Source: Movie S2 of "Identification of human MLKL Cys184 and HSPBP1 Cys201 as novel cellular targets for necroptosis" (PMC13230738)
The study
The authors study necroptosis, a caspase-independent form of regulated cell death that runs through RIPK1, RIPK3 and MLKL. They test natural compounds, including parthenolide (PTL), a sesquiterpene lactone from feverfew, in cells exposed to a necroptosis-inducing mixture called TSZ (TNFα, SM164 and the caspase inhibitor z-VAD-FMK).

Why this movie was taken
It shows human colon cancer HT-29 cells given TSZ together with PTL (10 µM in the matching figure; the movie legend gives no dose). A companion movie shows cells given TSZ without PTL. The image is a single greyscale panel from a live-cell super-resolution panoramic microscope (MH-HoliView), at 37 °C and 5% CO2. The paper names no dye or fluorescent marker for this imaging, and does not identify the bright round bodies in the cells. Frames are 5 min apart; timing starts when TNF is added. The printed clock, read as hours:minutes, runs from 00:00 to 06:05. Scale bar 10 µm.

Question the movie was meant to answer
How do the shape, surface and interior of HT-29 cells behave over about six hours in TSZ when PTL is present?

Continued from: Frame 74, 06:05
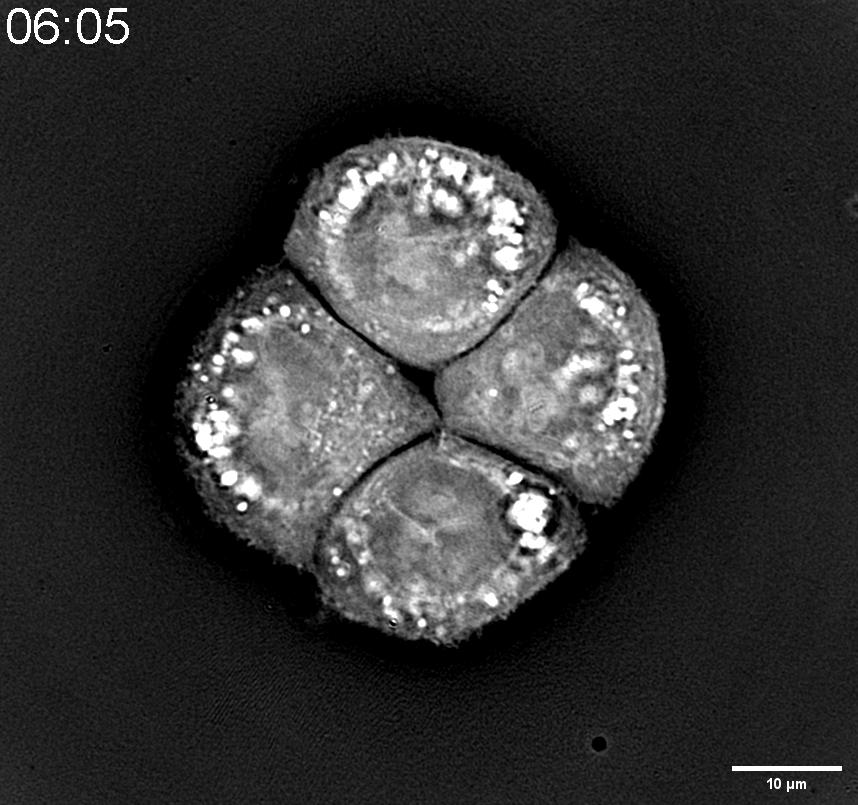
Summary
TNF with cIAP loss (SM164) and caspase-8 block (z-VAD-FMK) should push HT-29 cells toward RIPK1–RIPK3 signalling and MLKL-driven membrane rupture. With PTL present, the four cells kept intact borders, dense cytoplasm and fringed surfaces from 00:00 to 06:05. They rearranged contacts throughout: a contact shortened by 00:45, then partly recovered. A central cleft opened to about 1.7 µm by 02:00, narrowed slightly by 02:35, reopened by 03:00 and fluctuated between about 2 and 3 µm after 03:45, probably through changing cortical tension and adhesion. Round bodies repeatedly clustered and dispersed, with some apparent changes due to focus. A line crossed the lower nucleus from about 01:05, was branched by 03:35 and remained at 06:05.

The island also enlarged slowly, from about 37 × 40 µm to 44 × 46 µm (roughly 1,040 to 1,360 µm²), as all four cells bowed outward and deep notches formed between them. Frames with similar focus still show a gain of about a quarter, so focus and the cleft explain only part of it. Spreading, growth, rounding or mild swelling could contribute.

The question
The movie answers the descriptive question clearly for these four cells. They stayed joined, moved along their contacts, rounded gradually, kept continuous surfaces and repositioned their round bodies. None ballooned, lost its dense cytoplasm or ruptured. Frames 00:00, 02:35, 04:50 and 06:05 show this best.

The two TSZ-only companion movies make protection the best reading. There, cells parted and rounded mostly within 00:30–01:35, the first burst by 01:35–02:00, and the last by about 06:00 and 06:35. Rounding raised the cells' contrast before bursting emptied them; here cytoplasmic contrast stayed nearly steady. Still, this is one four-cell island in one focal plane, with no PTL-only control. Mild, sublytic swelling cannot be excluded. RIPK1, RIPK3 and MLKL activity were not imaged. In other HT-29 work with a similar mixture, phospho-MLKL precedes lysis by hours and gathers at cell junctions [PMC7305196], so intact cells need not lack active MLKL. The paper's simulations propose that PTL binds MLKL at C184, which this movie cannot test.

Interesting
1. The island enlarges gradually while its outline becomes scalloped (00:00, 02:35, 06:05). This could mean spreading or growth, weaker adhesion or limited sublytic MLKL activity. A surviving cell pair in the companion PTL-11 movie also gained roughly 18% in area over about seven hours, so slow enlargement need not lead to death. I am fairly sure of the enlargement and unsure of the cause. Three-dimensional volume imaging with E-cadherin and phospho-MLKL staining, in untreated, PTL-only, TSZ and MLKL-knockout cells, would separate these.

2. Round bodies tend to occupy the contact-free side of the nucleus, most clearly at 04:50 and 06:05, though the bias is already present at 00:00 and fluctuates. The TSZ-only islands show it at 00:00 too, so PTL is probably not its cause. Cell polarity or nuclear crowding could position them. I am moderately sure of the pattern, but not of their identity. Lipid-droplet and lysosome dyes, nocodazole and z-stacks would test this.

3. The lower nucleus carries a line that is Y-shaped later (01:20, 03:35, 04:50, 06:05), probably a folded or lobed envelope, though adjacent nuclei are possible. A rounded lobe is already outlined at 00:00, so the shape probably precedes the response to TNF. The line is clear; its meaning is uncertain. Lamin and DNA imaging in z-stacks, with untreated controls, would show whether it is a fold and whether treatment matters.

